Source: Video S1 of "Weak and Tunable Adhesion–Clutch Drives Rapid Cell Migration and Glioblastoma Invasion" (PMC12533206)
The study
The authors use mouse bone marrow-derived dendritic cells and human glioblastoma cells to test how cells transmit force to their surroundings as they move, and what the linker protein shootin1b and the adhesion molecule L1 do in this.

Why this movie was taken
It is the basic traction force recording, apparently of a wild-type cell (the legend gives no genotype). The cell lies on a soft laminin-coated polyacrylamide gel containing 200-nm fluorescent beads, covered by collagen gel plus Matrigel with 200 ng/mL of the chemoattractant CCL19. Left: DIC with the CMFDA-stained cell (blue) and beads, original positions green, displaced positions red (overlap looks yellow). Middle: beads, with blue lines marking movement from their original positions. Right: DIC, with yellow arrows giving direction and relative size of the calculated traction forces. Dashed line: cell boundary. The matching figure used one image every 3 s for 270 s; no clock or scale bar is visible in the frames supplied.

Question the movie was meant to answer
Does a dendritic cell exert traction forces on the gel beneath it, and if so where and in what direction?

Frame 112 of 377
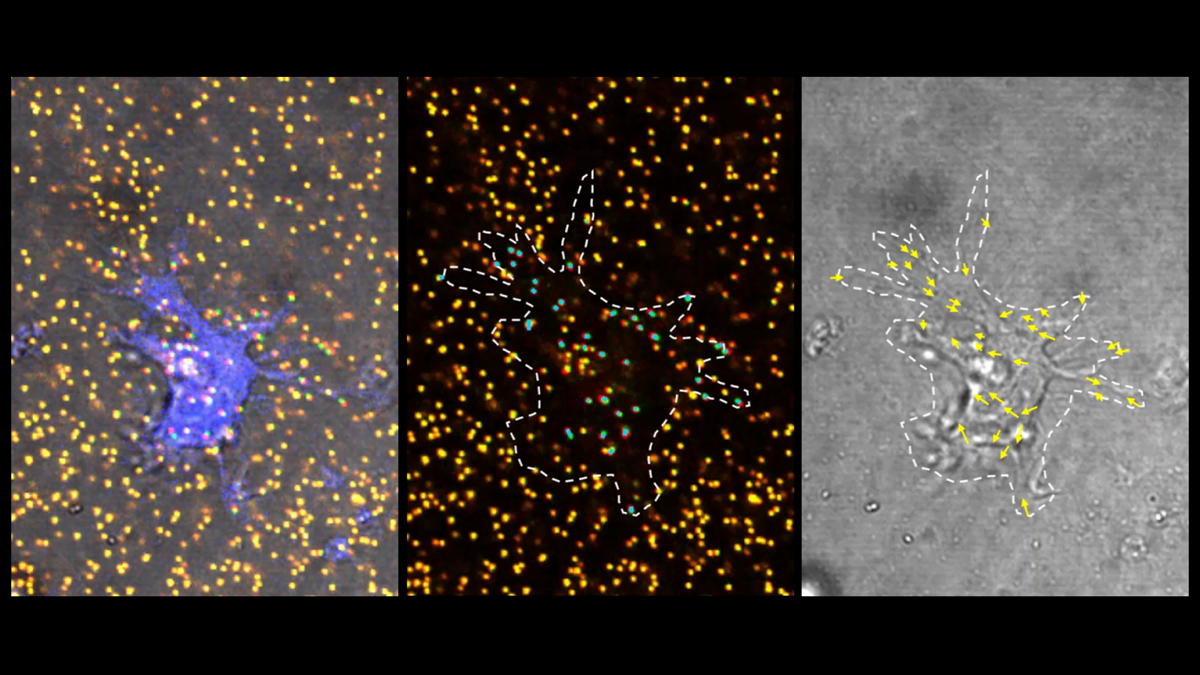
This dendritic cell sits between a soft laminin-coated gel and a collagen-Matrigel layer containing CCL19, the ligand for CCR7, the receptor that guides mature dendritic cells toward lymphatics. In such cells, actin polymerises at the leading edge and flows rearward, while myosin II contracts the network. A molecular clutch can turn that flow into traction: in neurons, shootin1b links actin filaments to L1, which binds laminin. Because dendritic cells can also migrate in 3D without integrins, whether they pull on their surroundings at all is a real question. The beads answer it by reporting gel deformation, but they do not identify the clutch.

The cell is already loading the gel. It is branched, with thin protrusions extending in several directions from a thicker body, so one frame cannot establish a migration axis. Beads beneath the cell and its protrusions are displaced, while most distant ones overlap their original positions, placing the deformation locally at the cell. In the protrusions on opposite sides, and in the single process at the other end, the force arrows point mostly inward, as expected if adhesions there grip inward-moving actin. Beneath the body, directions are more mixed, probably because pulls from several protrusions meet and partly balance there.

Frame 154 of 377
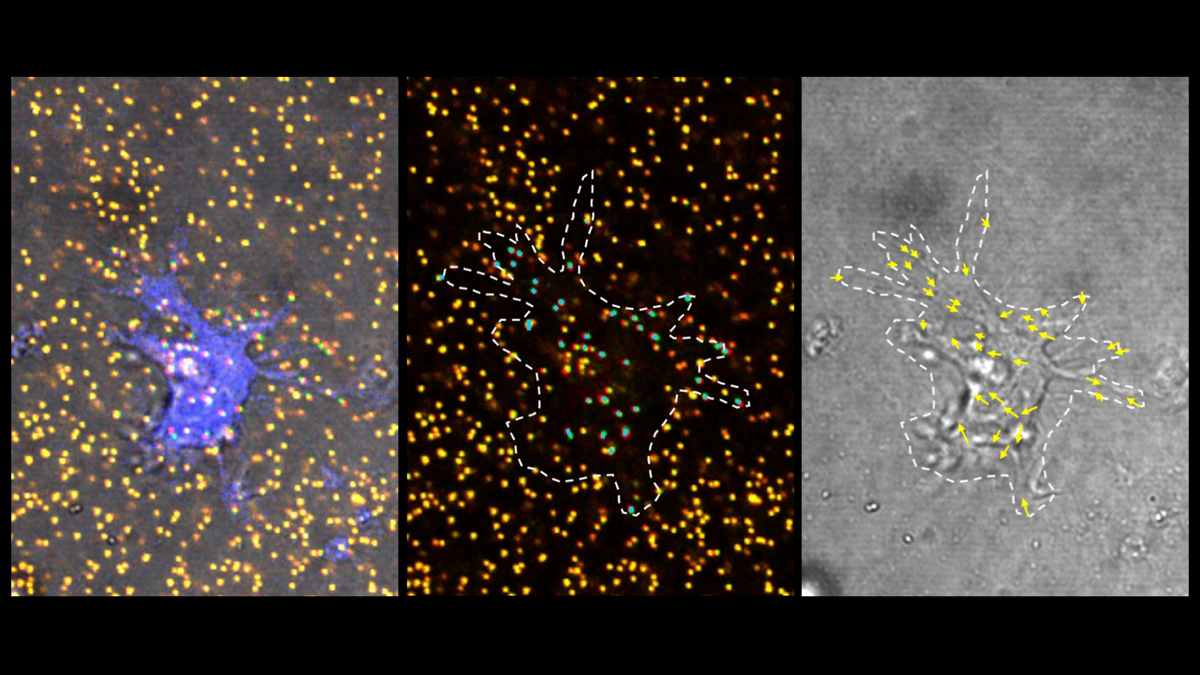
The dendritic cell shows no detectable change over this interval: its protrusions, the displaced beads beneath it and the mostly inward traction arrows in the protrusions are all unchanged. That could be read as a steady pull, with adhesions holding the gel under constant load while actin flow and clutch slippage stay in balance. I would not draw that conclusion. Even the fine texture of the cell body and background repeats, so this is probably one image held on screen rather than successive time points.

In other work, dendritic cell protrusions usually remodel within tens of seconds, and individual clutch bonds turn over faster still, so a living cell should show at least small fluctuations in shape and bead position. The evidence therefore still amounts to a single snapshot of a cell under tension. Whether the traction persists, pulses or shifts between protrusions remains open, as does the direction of migration.

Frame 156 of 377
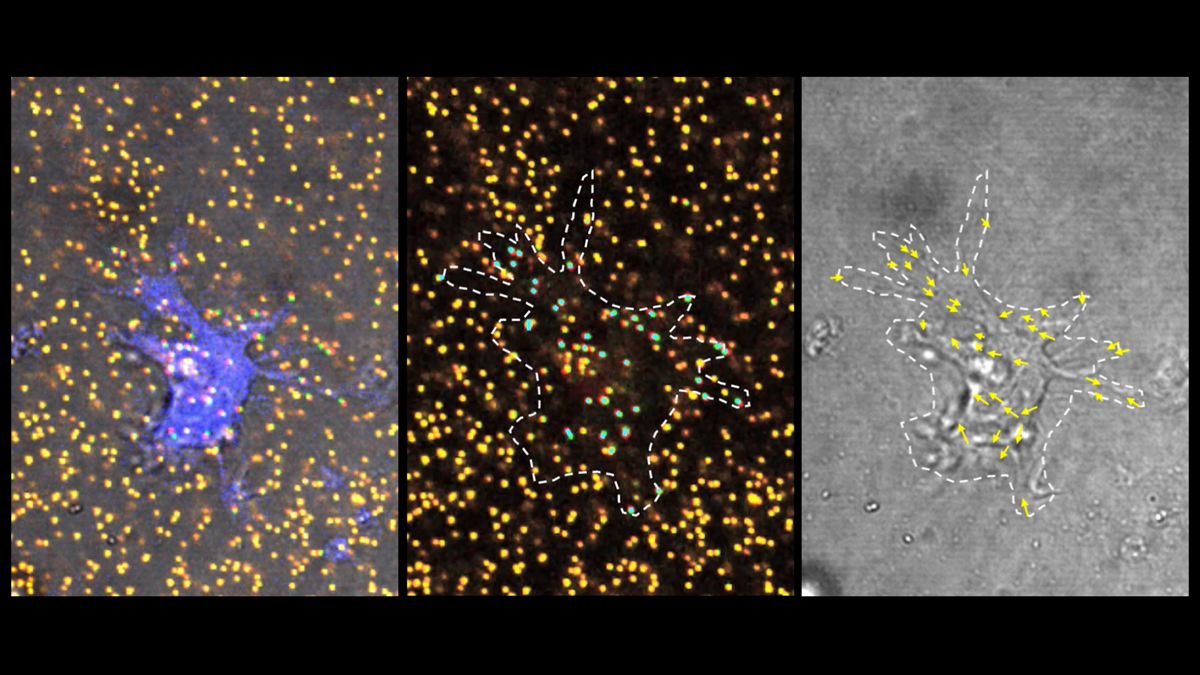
The dendritic cell keeps the gel under essentially the same load. Beads beneath its body and protrusions keep nearly the same displacements, with no sign that a protrusion has let go or begun a stronger pull. The one addition is a bead at the side of the process at the lower end, now scored as displaced. Its shift is small, so a slight local increase in pull is possible, but so is a bead newly passing the scoring criterion.

The cell boundary is also traced differently along the lower body, but I would not call this retraction: both DIC views are unchanged, and only the bead view, with a brighter background overall, seems to have been updated. This fits the earlier suspicion of a held image. If the bead view is a new time point, it hints at brief persistence of traction, but says nothing yet about actin flow, clutch turnover or migration direction.

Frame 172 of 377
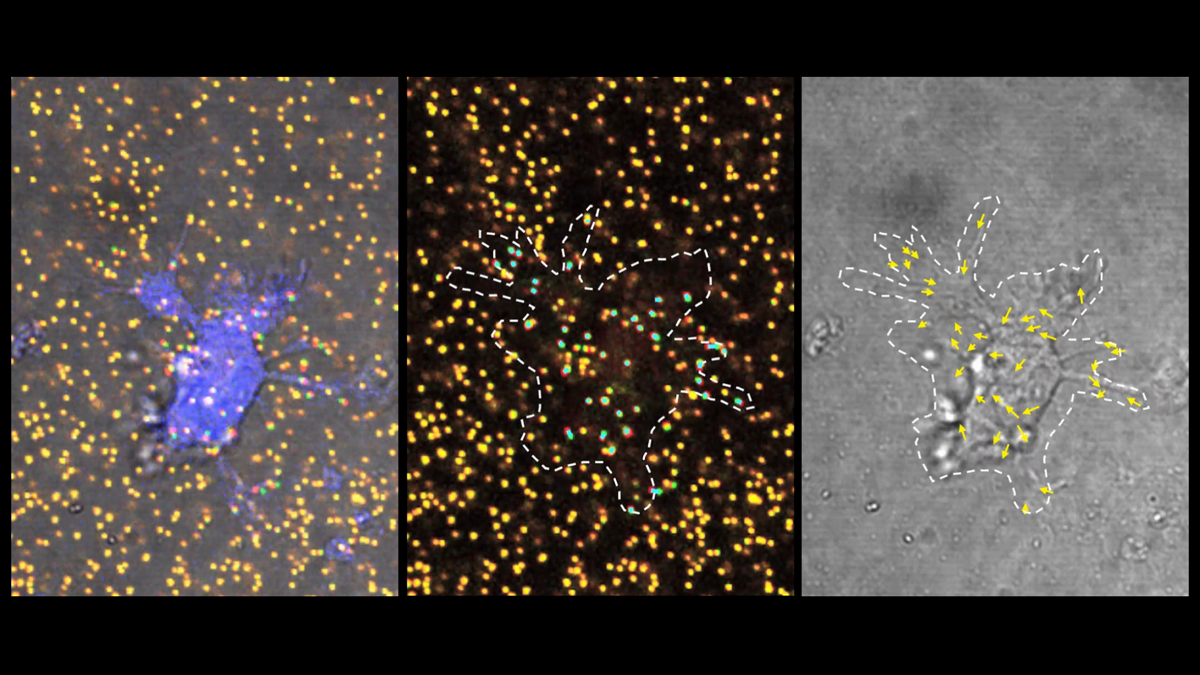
The dendritic cell is now clearly remodelling, with a new leading side beginning to form. The spike between the upper process and the side processes widens into a sheet with a fringed edge, probably by Arp2/3-driven actin branching. The body narrows and shifts toward it, while the opposite flank withdraws, leaving refractile lobes or folds with little CMFDA signal. Actomyosin contraction probably drives this withdrawal. Successive images begin only in this interval, and the cell changes within the first few of them, so the earlier stillness was a held image rather than a steady state.

Traction redistributes along with shape. Inward pull persists at the base of the sheet and in the side processes, but the fresh sheet carries a single arrow, and it points outward: the bead beneath the former spike first relaxes, then is drawn toward the new margin. That bead may already lie behind a contracting part of the sheet, and there is no sign yet of inward grip at the margin itself, though sparse beads could hide it. The upper process shortens yet still pulls inward, while the arrow at the tip of a neighbouring slender process disappears, consistent with local unloading. Directed migration toward the sheet is plausible but unproven.

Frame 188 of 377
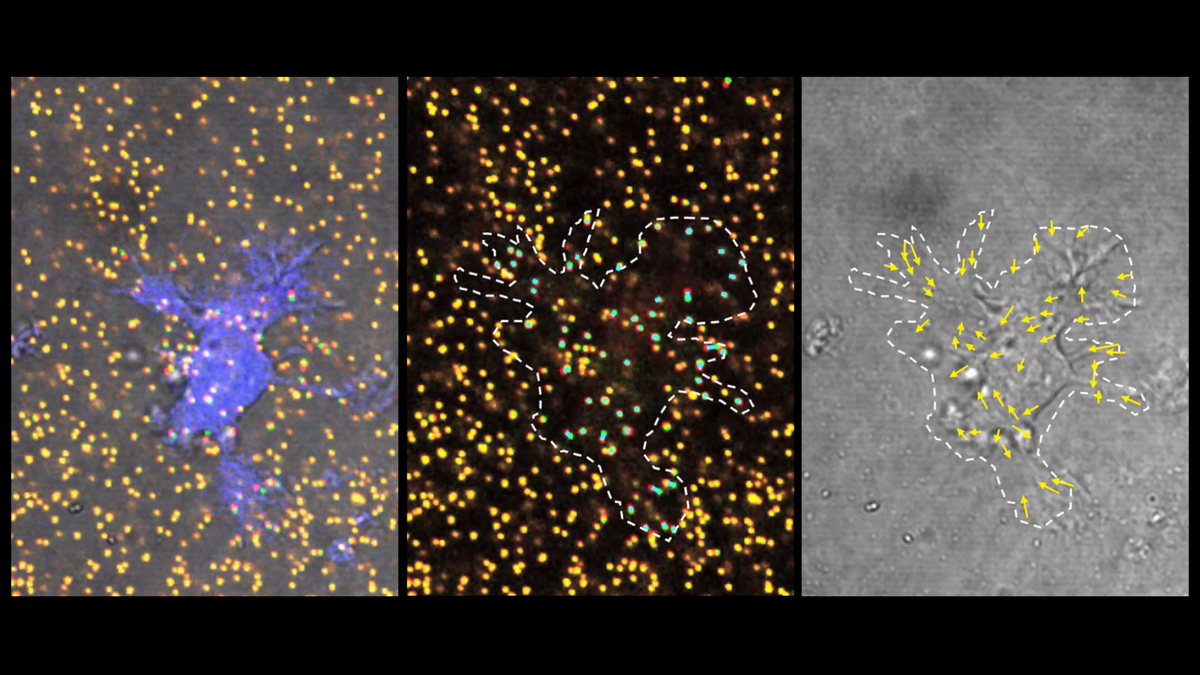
The dendritic cell is now advancing two fronts and pulling on the gel beneath both. The upper sheet fans into a broad, rounded lobe with radiating ridges, probably actin-rich veils or folds. Inward arrows now appear near its margin, while the arrow at its base lengthens toward the lobe, so pulls are starting to converge within the new front. Arrows are drawn only inside the traced boundary, and displacement beneath this lobe shows no consistent delay behind the advancing edge, so the earlier idea that protrusion runs ahead of clutch engagement is not strengthened here.

At the opposite end, the thin process fills with CMFDA-labelled cytoplasm and broadens into a second lamella. Its arrows lengthen late in the interval and point back toward the body, as expected if newly gripped actin flow loads the gel. Arrows in the upper-left process also lengthen inward.

The refractile lobes on the flank shrink, perhaps through resorption or a shift in focus. With fronts growing at both ends and the body barely moving, directed migration toward the sheet now looks less certain; the cell may be in a tug-of-war between protrusions.

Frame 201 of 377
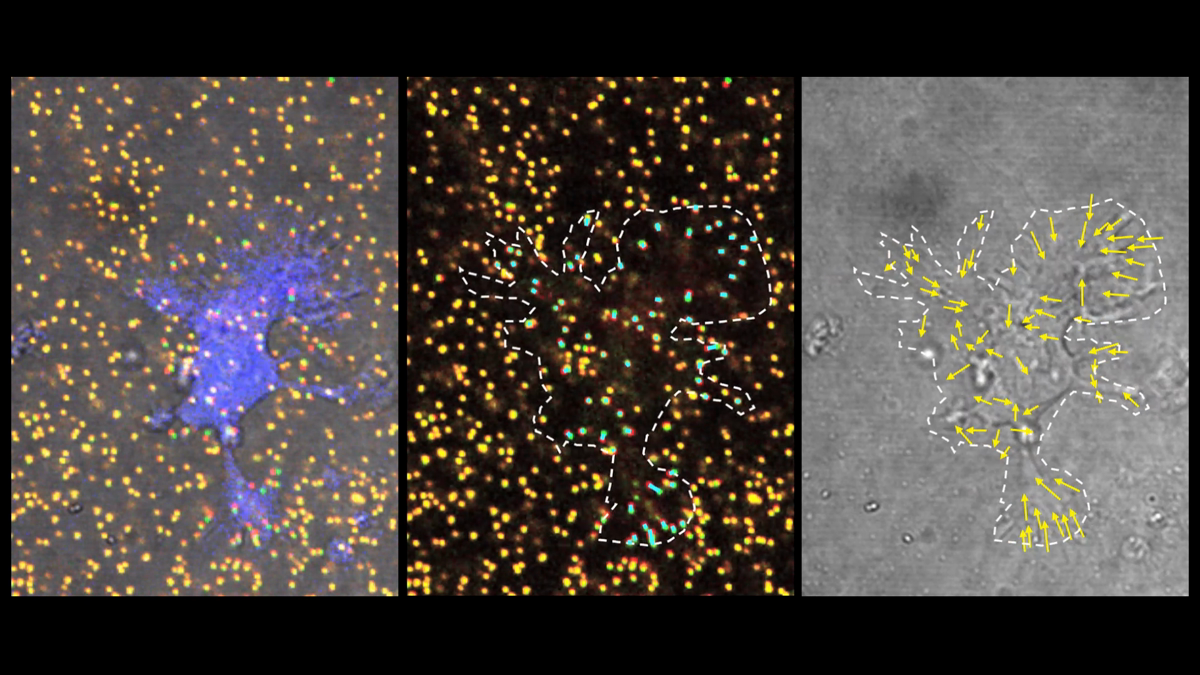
The dendritic cell is now pulling hard from both ends, and the strongest gel deformation has moved out to its two spreading fronts. In the upper lobe, inward arrows multiply and lengthen as the margin advances. At the opposite end the lamella's edge fans out, and its few arrows become a dense row pointing back toward the body. Newly enclosed beads add to the count, but arrows already present also grow, so the load itself is rising. This is what a clutch gripping retrograde actin flow would produce, although flow and clutch are not visible here.

The two sets of pulls roughly oppose each other, as expected for a cell whose net traction must stay near zero, and this strengthens the tug-of-war reading. Meanwhile the connection to the lower lamella thins to a narrow CMFDA-labelled stalk, and the lower flank of the body draws in, probably through tension and cortical contraction. The body barely moves, so neither front has yet won.

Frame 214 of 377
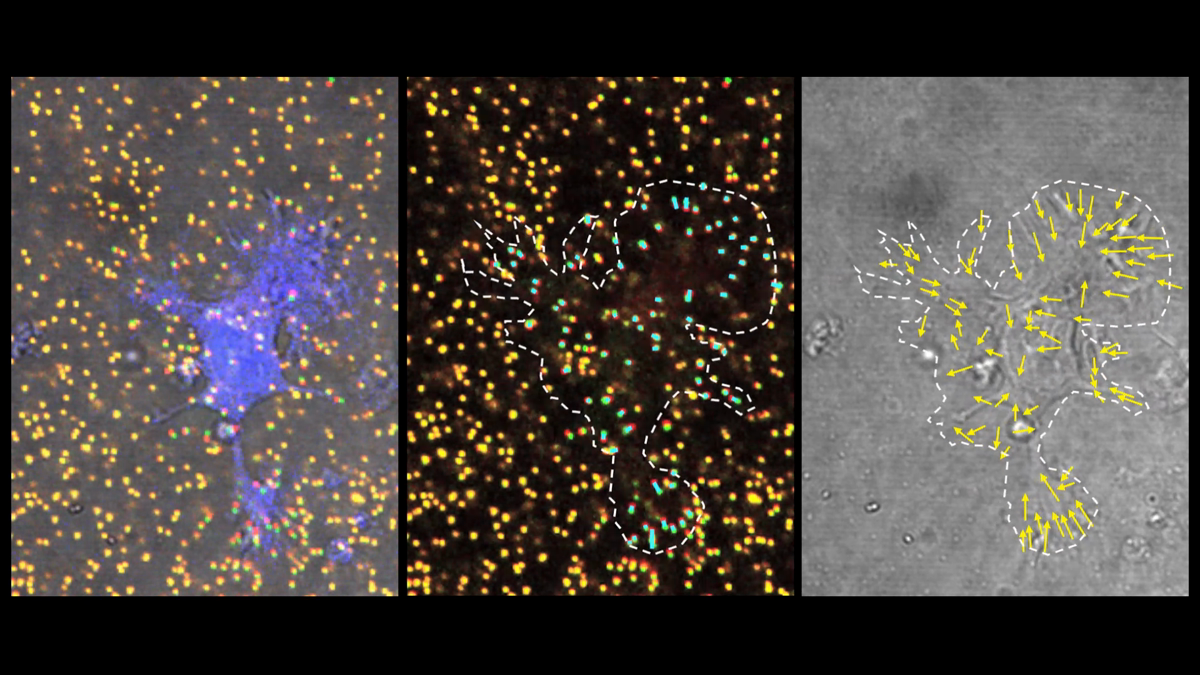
The dendritic cell is shifting the balance toward its upper front while the lower lamella keeps its grip. The upper lobe's margin keeps advancing, and inward arrows now line its top edge, where they were sparse. Beads already beneath the lobe also move further, so the load is rising, consistent with more clutch engagement. Because displacement beneath this lobe shows no consistent delay behind the edge, the new arrows do not show that grip lags protrusion.

The body's lower flank draws up, leaving the lower-left process and one side process as thin strands resembling retraction fibres. Its connection to the lower lamella stays a slender stalk, with a rounded refractile swelling at its base, perhaps a bleb or gathered membrane. Actomyosin contraction plus tension probably drives this thinning. Yet the lower lamella still points a dense row of strong arrows toward the body and edges slightly outward, so it is not a passively retracting tail. Arrows also remain beneath the dye-poor lower-left flank, perhaps from residual attachments or gel strain spreading from nearby. The tug-of-war is unresolved, but cytoplasm now favours the upper front.

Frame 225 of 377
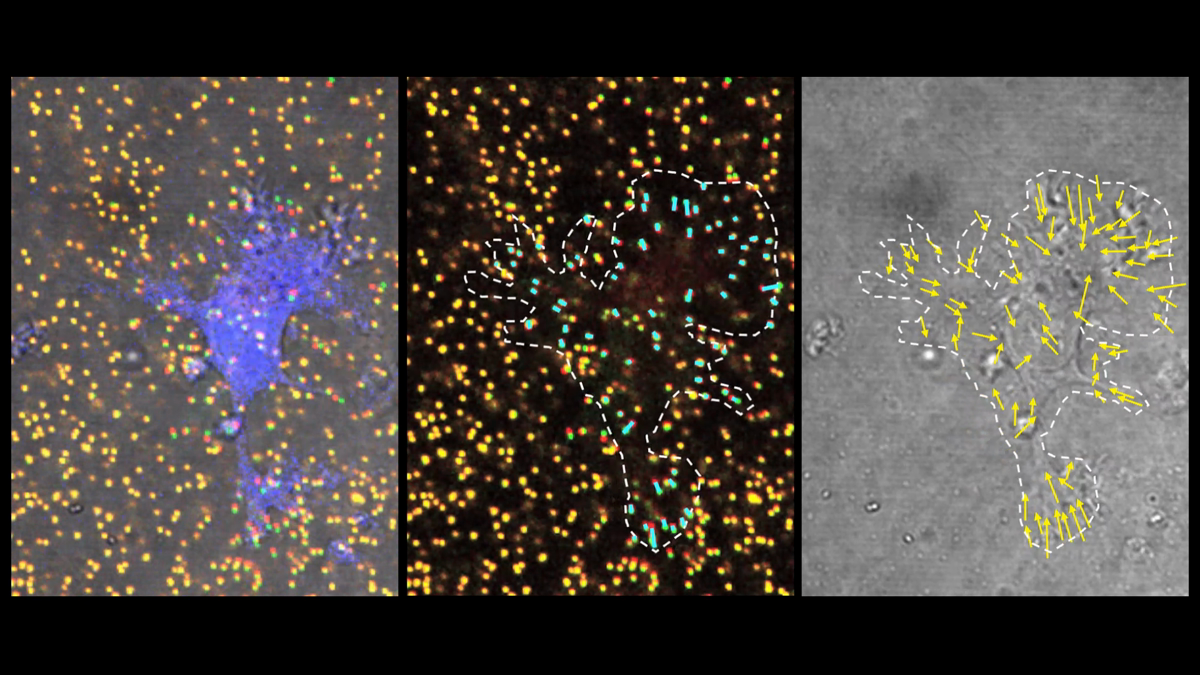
The dendritic cell is giving up its lower-left anchorage and drawing its cell body toward the upper front. The thin lower-left strand first disappears as a distinct process, then the body's broad base narrows into a cone feeding the stalk, probably through actomyosin contraction and tension. Several arrows vanish from that flank, but beads there still look displaced after the boundary is redrawn inside them, so their loss does not prove the gel unloaded.

The upper lobe advances only slightly, while folds rise along its margin, probably ruffles, and its inward arrows lengthen, especially late in the interval. Because this edge was already scored, the load itself is probably increasing. Arrows beneath the body, earlier mixed, now include more that point up toward the lobe's base, including one that lengthens markedly, suggesting that pulls are converging there. The lower lamella keeps strong arrows toward the body, so the tug-of-war continues, though body shape increasingly favours the upper front.

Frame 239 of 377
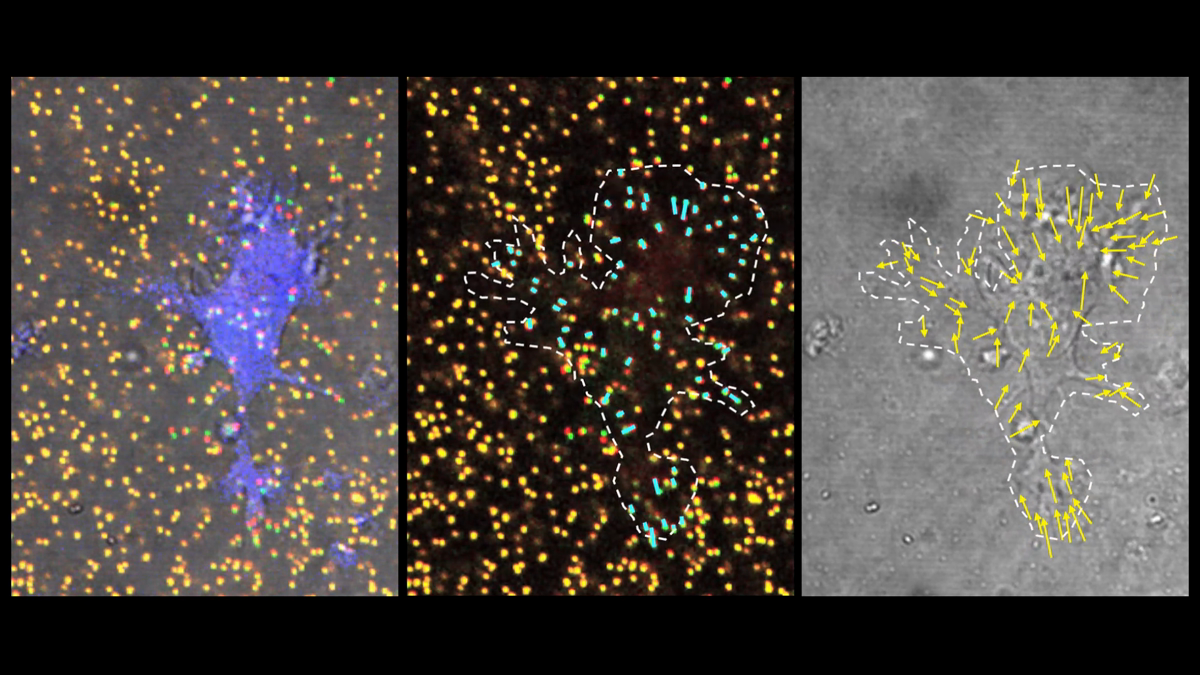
The dendritic cell is narrowing both fronts while keeping strong tension between them. The upper lobe edges forward at its top and upper-left margin, but its outer flank withdraws and CMFDA-labelled cytoplasm concentrates nearer the centre. Dark and bright folds rise on both shoulders late in the interval, probably where poorly attached membrane lifts into ruffles. A long inward arrow on the withdrawing flank disappears, suggesting local release, though the boundary also moves inward there; arrows along the top and upper-left margin increase.

The lower lamella shrinks from a fan to a compact foot and its tip draws slightly toward the body. The arrows that remain stay long, but displacement around its tip is beginning to ease, so it is starting to behave like a trailing end under load rather than a competing front. Beneath the body, mixed arrows turn almost uniformly toward the lobe late in the interval, and several along the lower side process also turn away from inward. This places the gel under the body on the rear side of a contractile centre that probably now lies at the lobe's base. The body hardly advances in this interval, but its lower edge has already withdrawn toward the upper front by about 40% of the body's original length, so polarity is clear.

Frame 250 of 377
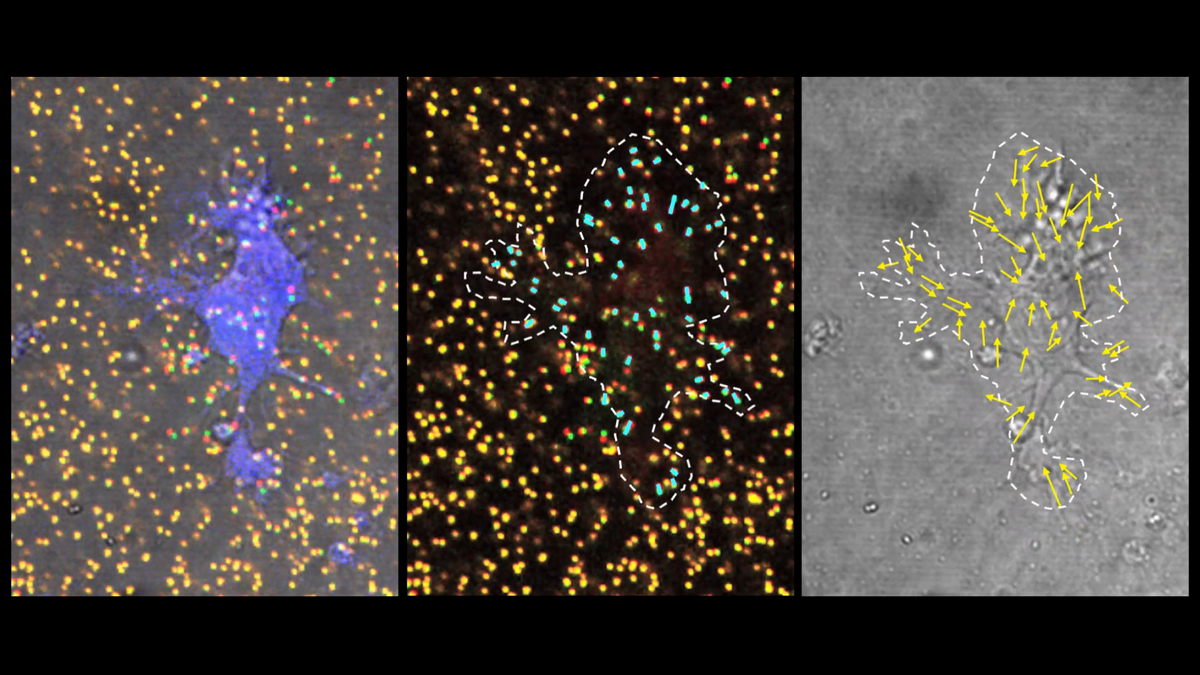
The dendritic cell is releasing its lower anchorage, so the foot now behaves as a trailing end rather than a rival front. Early in the interval its tip withdraws abruptly toward the body, and the dense row of traction arrows drops to about three. Beads left behind ease back more gradually, with mean displacement about halved by the end, which suggests real unloading, probably as adhesions there fail in turn under contractile tension. The remaining foot still pulls toward the body, through a stalk now so thin that its CMFDA signal is almost interrupted.

The upper lobe narrows from a fan into a pointed front: its tip pushes forward while its outer flank draws in and loses a cluster of long inward arrows. Displaced beads just outside the redrawn flank mean that load has not fully gone there. Inward pull persists near the tip and inner margin, and beneath the body all clear pulls point toward the lobe. Refractile folds gather within the lobe, probably membrane bunched by narrowing. The body's lower edge continues a slow forward creep, so release follows an advance already under way.

